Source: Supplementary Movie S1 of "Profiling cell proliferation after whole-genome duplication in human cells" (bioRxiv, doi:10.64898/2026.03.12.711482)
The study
The authors make human colorectal HCT116 cells (near-diploid) skip cytokinesis so that their whole genome is doubled, film them for about 6 days, and trace cell lineages by hand, noting how each cell divides and what becomes of it.

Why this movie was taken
It is the entire view of one of three independent experiments (S1-S3), from which lineages were traced. Mitotic cells collected after nocodazole were treated with cytochalasin B for 2 h, washed and seeded in a chamber well; filming began 12.5 or 13 h after induction. Cells with a doubled genome have two nuclei in their first cell cycle; uninduced cells may also be present. All cells stably express histone H2B-mCherry, marking interphase nuclei and mitotic chromosomes (presumably the magenta; the grey appears to be transmitted light). One stitched panel of many tiles, 1 cm × 1 cm, 20× objective, 2 h per frame, 77 frames; no printed clock or scale bar. The paper does not identify the large dark rod-like objects.

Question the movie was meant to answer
How do cells with a doubled genome, and their descendants, proliferate across the well over several days?

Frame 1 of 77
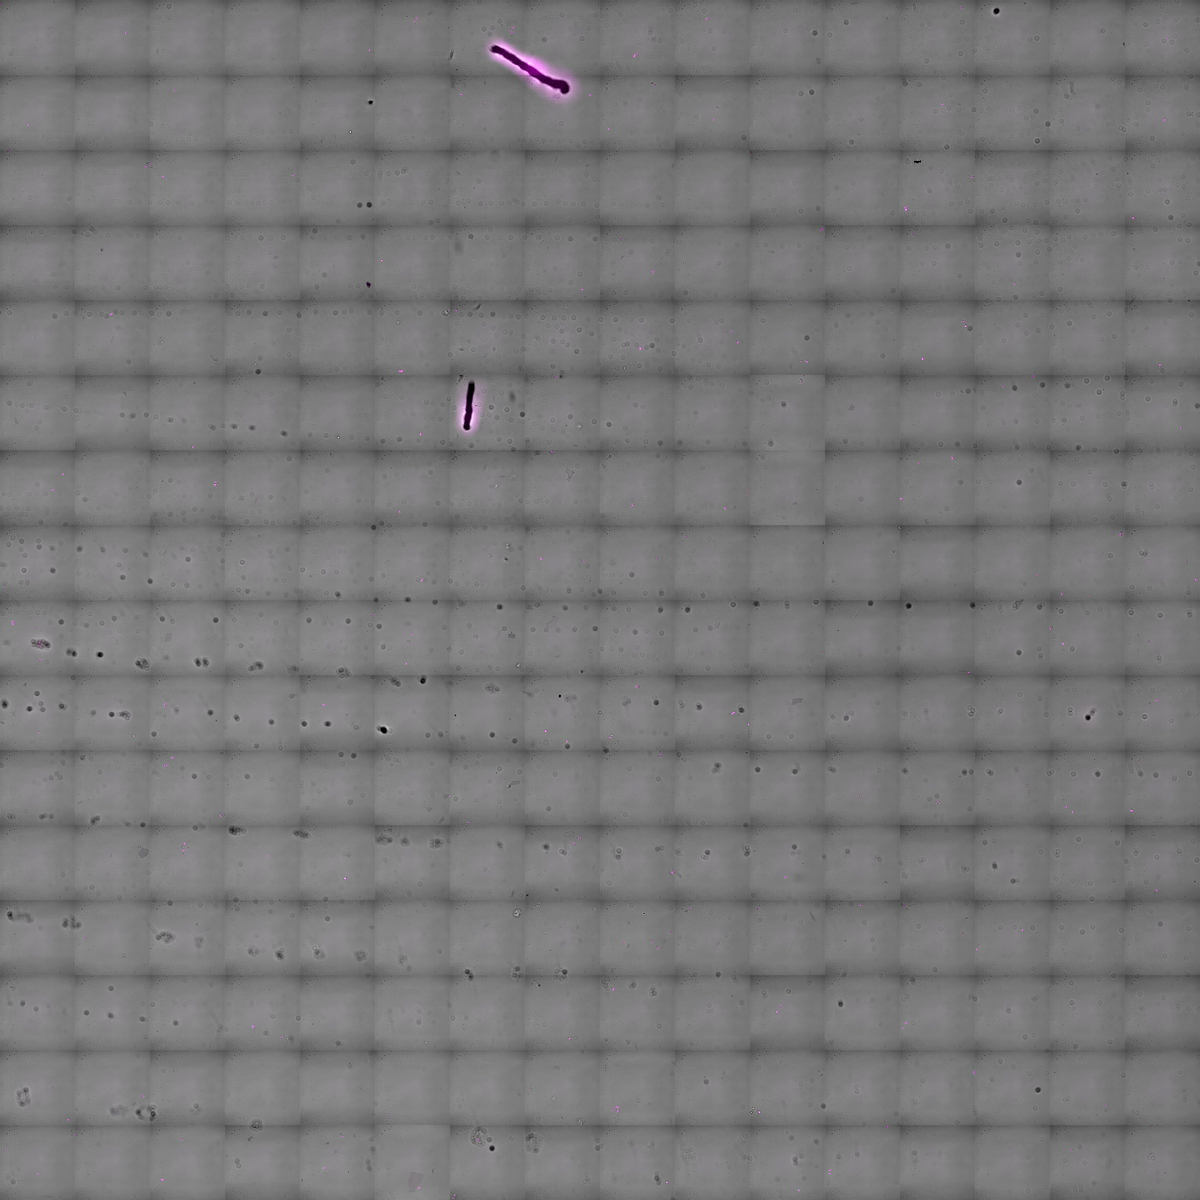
These HCT116 colorectal cancer cells have just been pushed through a failed division. Normally, an actin-myosin ring pinches a cell in two after its chromosomes separate. Cytochalasin B blocks actin assembly, so the furrow fails and one cell keeps both chromosome sets, usually as two nuclei, along with a doubled complement of centrosomes. At the next mitosis the two sets can mix on one spindle. Known from other work, the extra centrosomes may cluster into two poles or build a multipolar spindle that distributes chromosomes unevenly, and HCT116 cells have functional p53, which can arrest or kill cells after such errors. The experiment asks which lineages survive this and expand.

About half a day after induction, the population is still a thin scatter of founders. H2B-mCherry appears only as tiny, isolated specks, singly or in small groups, with most of the 1 cm field empty and no colonies yet. That spacing should let each family be followed as it grows. Single nuclei span barely a pixel or two here, so I cannot tell doubled cells from uninduced ones or see division stages. Many faint round spots lack histone signal and are probably not live cells; the glow around the two unidentified rods should not be read as chromatin.

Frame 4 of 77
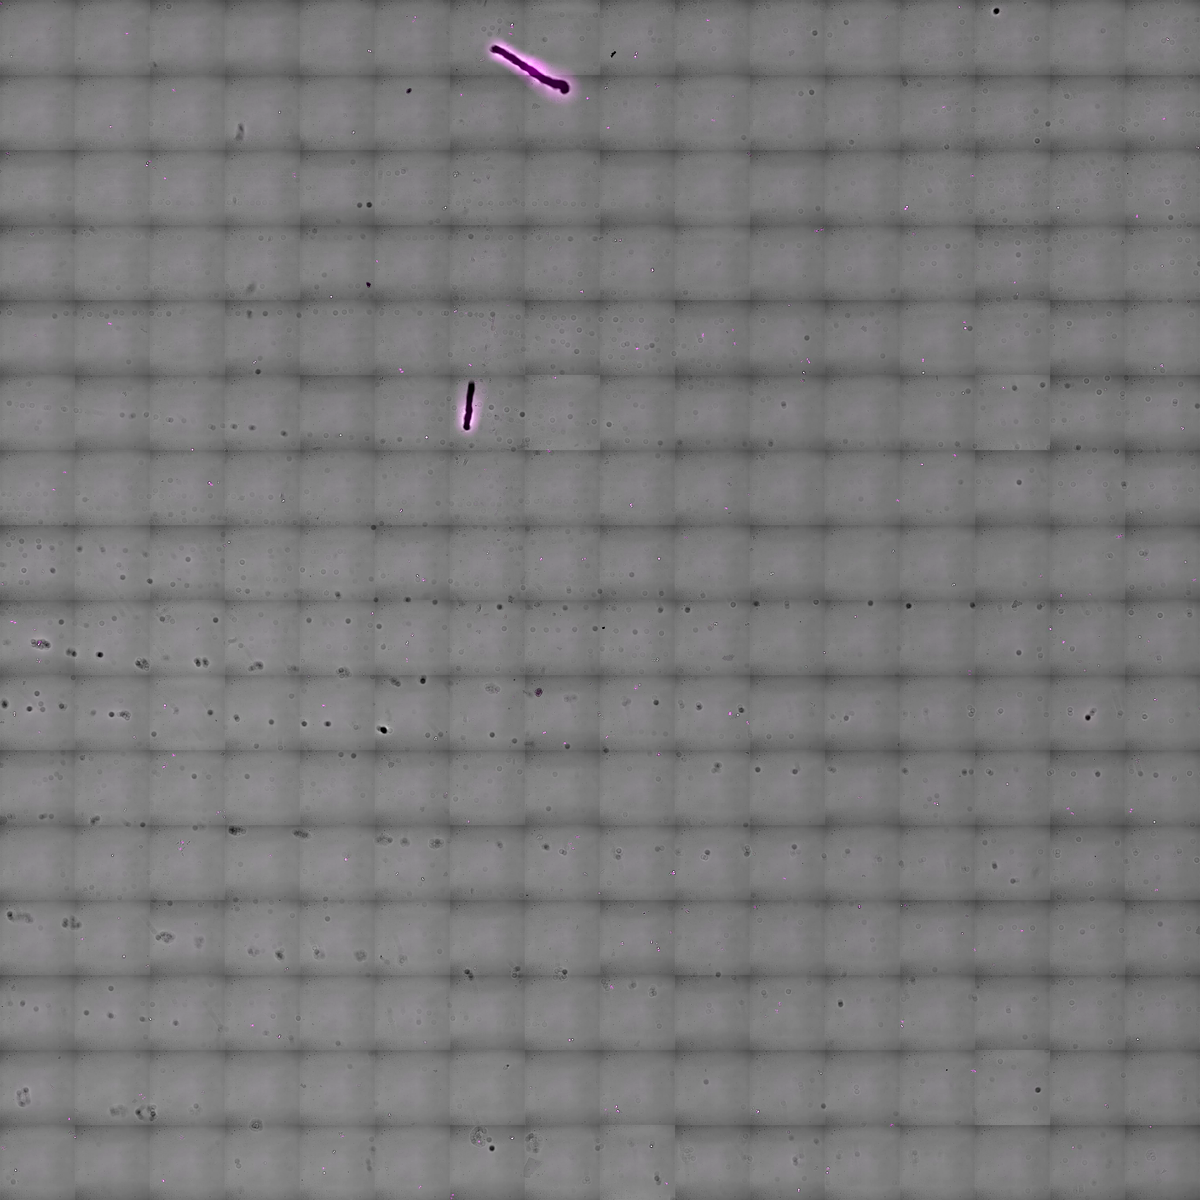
The founders are probably nearing the end of their first cell cycle after induction, and some may already be dividing. Six hours on, at roughly 19 h, more H2B-mCherry specks stand out across the well, and several have a bright point beside or within them. Many of the original specks remain close to where they started, so these cells have attached and are moving little at this scale.

Mitosis could explain the brighter points: a dividing cell rounds up and compacts its H2B-loaded chromosomes, which concentrates both scattered light and fluorescence. Known from other work, HCT116 cells cycle in somewhat under a day, so the timing fits. Dying cells also round up and condense their chromatin, and slight refocusing or late settling could add specks, so the rise is not a division count.

No family has formed a clear colony. The faint round spots without histone have mostly stayed fixed, which supports reading them as non-cellular.

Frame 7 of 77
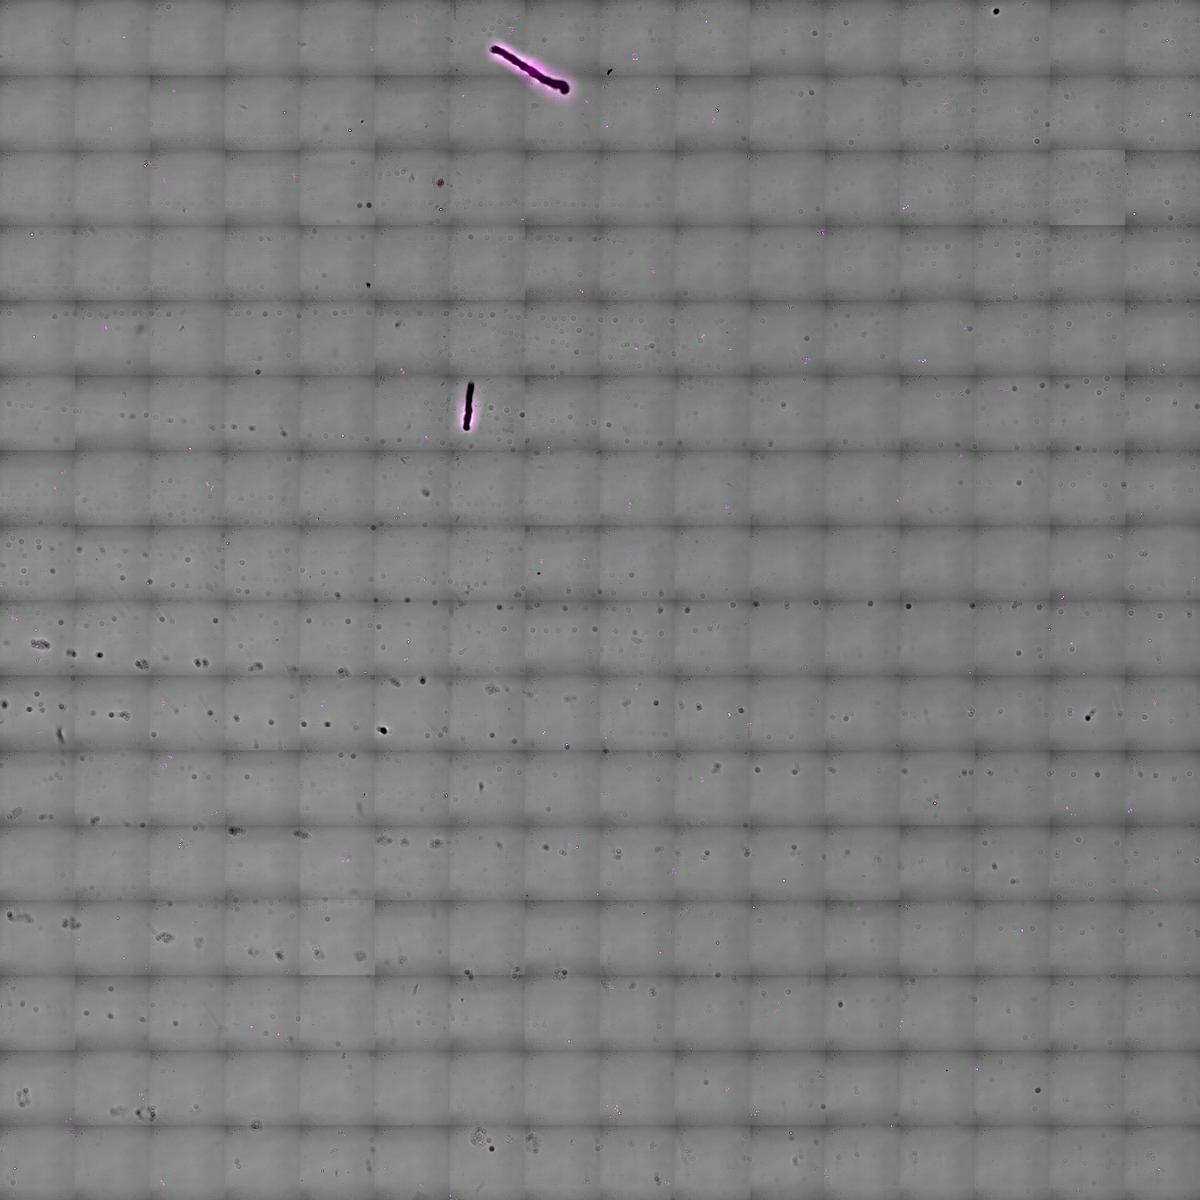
The first post-doubling divisions are probably under way by about 25 h. Resolved H2B-mCherry points rise by about a fifth over these six hours, from roughly 160 to just under 200, while the number of separate sites stays near 140. Single-point sites become fewer and sites with three or more points rise from about 3 to 11. Nine in ten points lie within 50 µm of an earlier one, so nuclei are being added beside existing founders, as division with daughters staying close would do. Two points alone could still be the nuclei of one binucleate cell moving apart, but this explains groups of three or more less well.

In other work, about 91% of binucleated HCT116 cells made with cytochalasin B entered mitosis (PMC3208627), so a wave of this kind is expected. Many founders remain single, which fits unsynchronised cycling or arrest. In other cell lines, extra centrosomes can activate the PIDDosome, whose caspase-2 cleaves MDM2 and so stabilises p53 (PMC5287111); nothing here tests that. Several dark bodies appear or vanish between frames, probably floating debris rather than cells being born or dying.

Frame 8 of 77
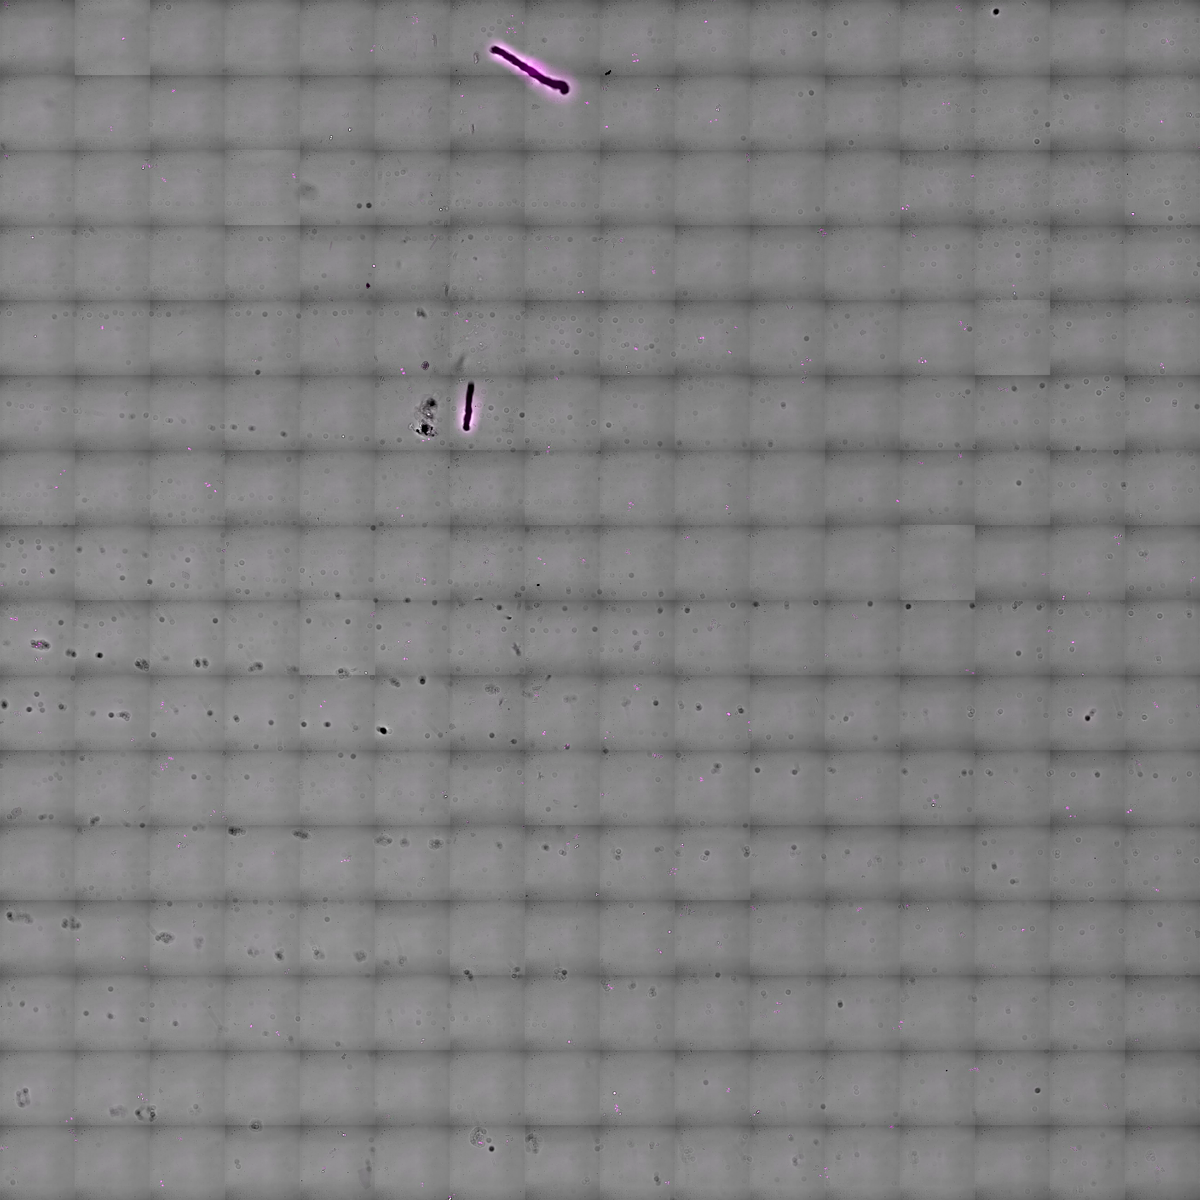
The first division wave continues: by roughly 27 h the resolved H2B-mCherry points have risen by about a fifth in two hours, from just under 200 to about 240. Part of the step may be clarity, because the fluorescence background was lowest in the earlier frame. Nearly every earlier point keeps its place, so the cells remain attached and hardly migrate, and over nine in ten points lie beside an earlier one. Small groups to the right of the smaller rod spread into two or three points side by side, as daughters settling next to each other would, though a pair could also be the two nuclei of one cell.

The sampling matters here: in other work, a normal HCT116 mitosis takes about an hour or less, so many divisions would fall between frames and show only as extra nuclei. Multipolar mitoses often last longer and are more likely to be caught.

The dark clump newly beside the smaller rod arrived within one frame, far too fast for growth. It is probably drifting debris or detached dead cells.

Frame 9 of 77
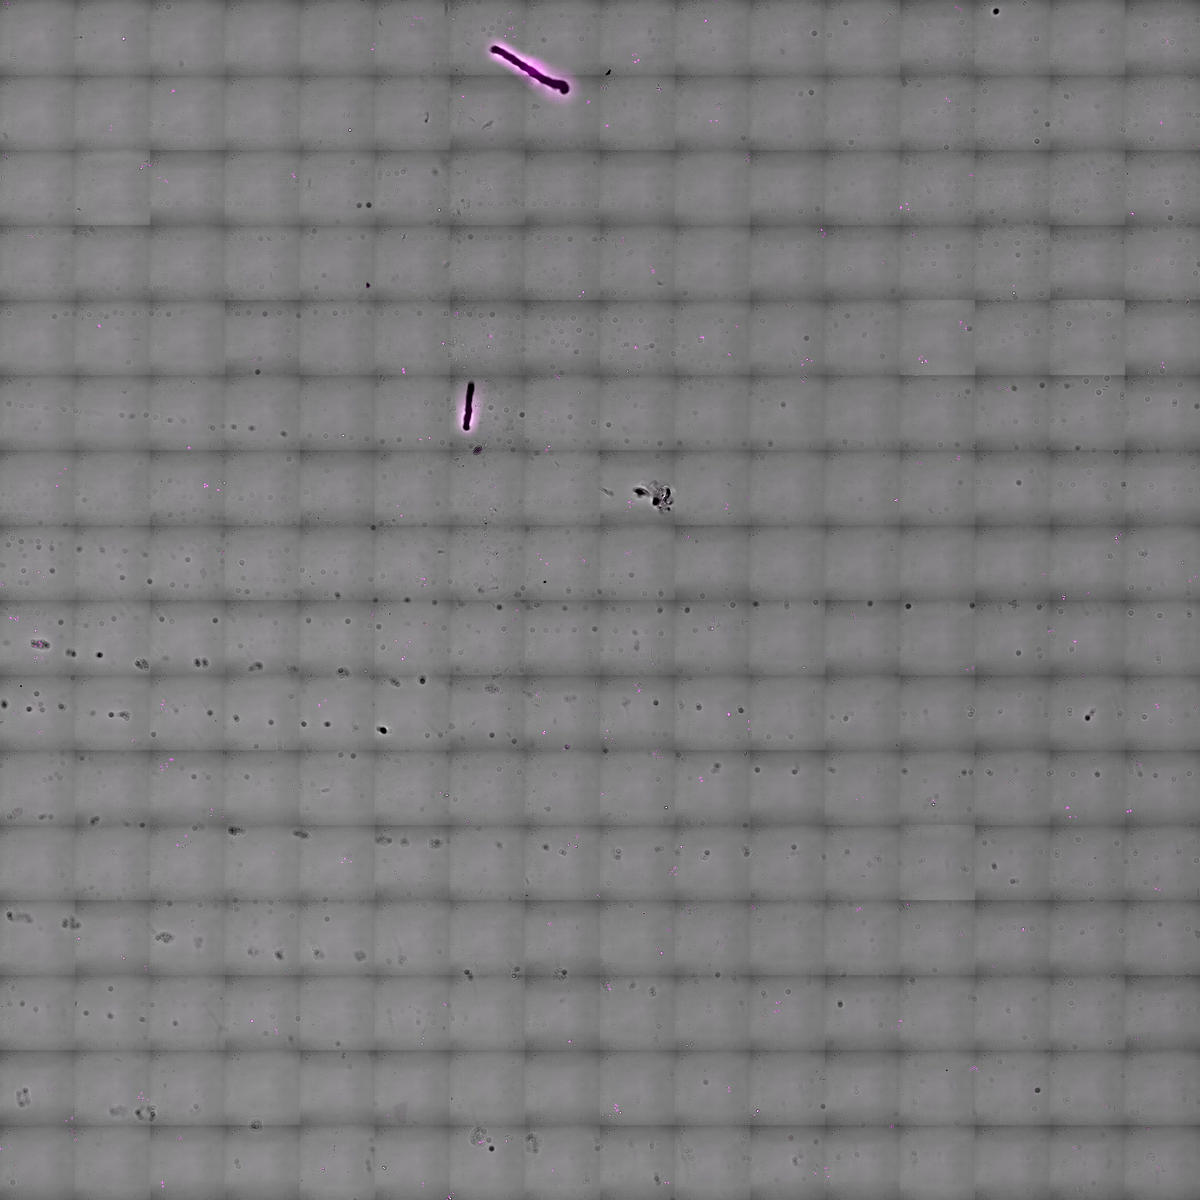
At roughly 29 h the founders are multiplying in place: resolved H2B-mCherry points rise again, from about 240 to 270, and sites with three or more points go from about 14 to 23. Earlier points almost all persist, so the increase is mainly nuclei added next to existing founders. A small group below and right of the smaller rod now resolves into about three points where two stood out, and another group farther below it is also more spread. Division between frames would do this, and three nuclei could even reflect a multipolar mitosis. Any single site could still be two nuclei coming apart, a neighbour coming into focus or a fragmenting dying nucleus, so the individual cases remain candidates.

The dark clump that sat beside the rod is now about 2 mm away, far beyond what an HCT116 cell could crawl in two hours, which strengthens the reading of drifting debris. H2B-positive specks at its former edge are still there, so those cells are adherent and were not swept along. Such drifting material can briefly hide a founder, so a nucleus missing from one frame does not mean death.

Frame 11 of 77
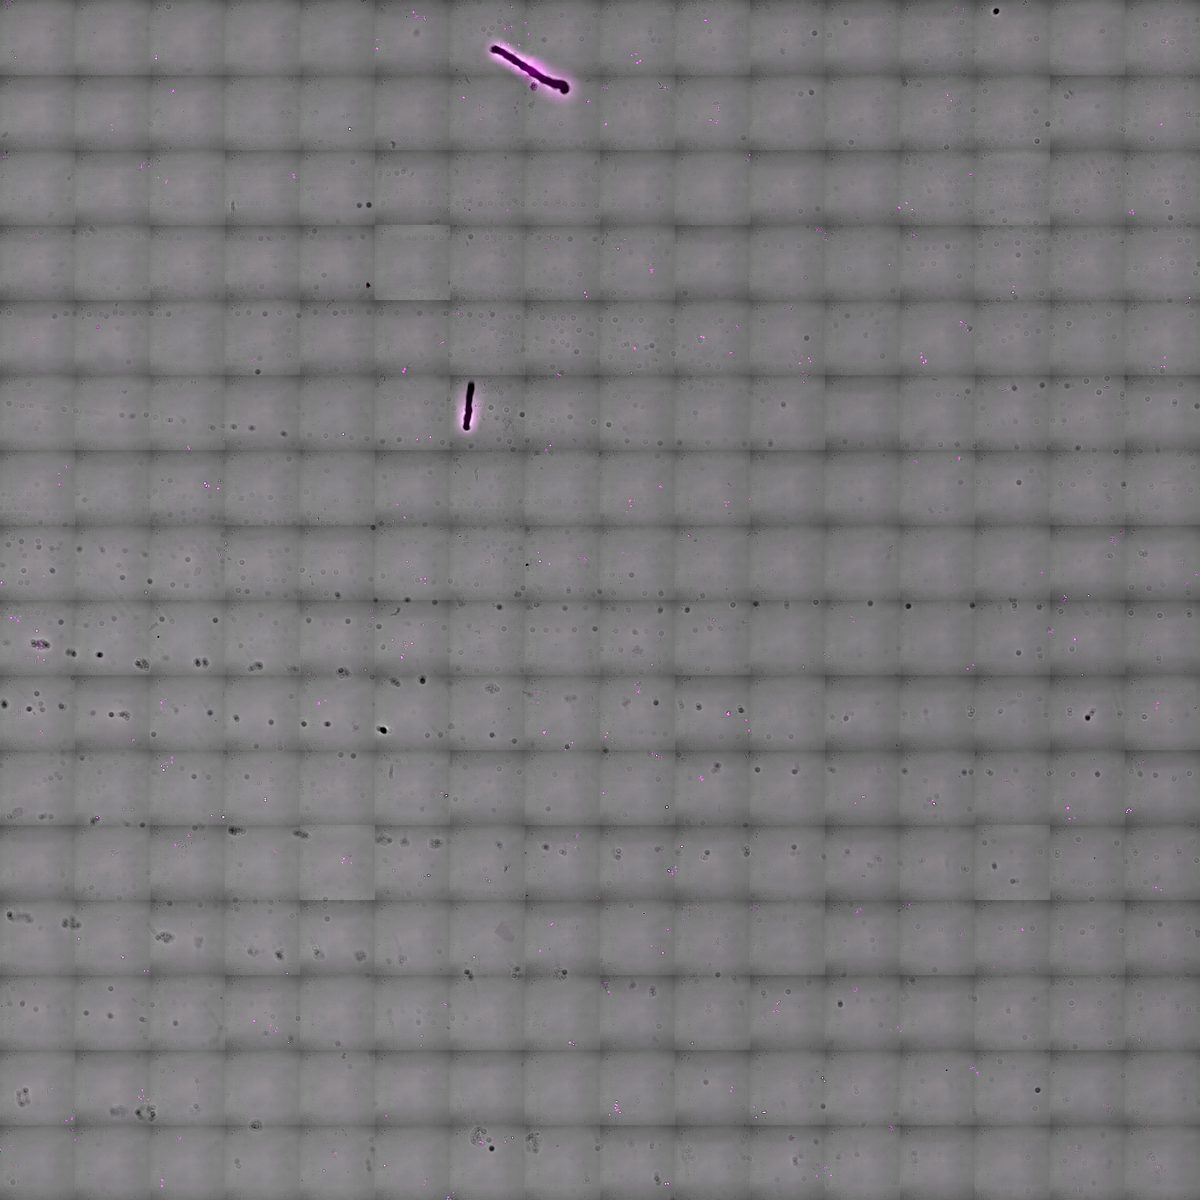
By about 33 h the first wave of divisions has roughly doubled the resolved nuclei: H2B-mCherry points number about 320, against about 150 at the start of filming, and sites with three or more points now number about 35. The rise is still going on in these four hours, by some 45 points. Two founder sites show it clearly, one left of and below the smaller rod and the other farther down toward the left side of the well, each resolving into several separated points. Chromosome segregation followed by daughters flattening side by side would do this. The points are too small to tell bipolar from multipolar division. Refocusing adds some: about a tenth of the points now stand well apart from any earlier one.

About 110 sites still show one point, so the founders are unsynchronised or some are arrested. In other work, 29% of mitoses in binucleated HCT116 cells were multipolar (PMC3208627), so uneven daughters are likely among these families.

Where the drifting clump had lain, a small H2B-positive group is now visible and persists, so it was probably masked rather than newly born.

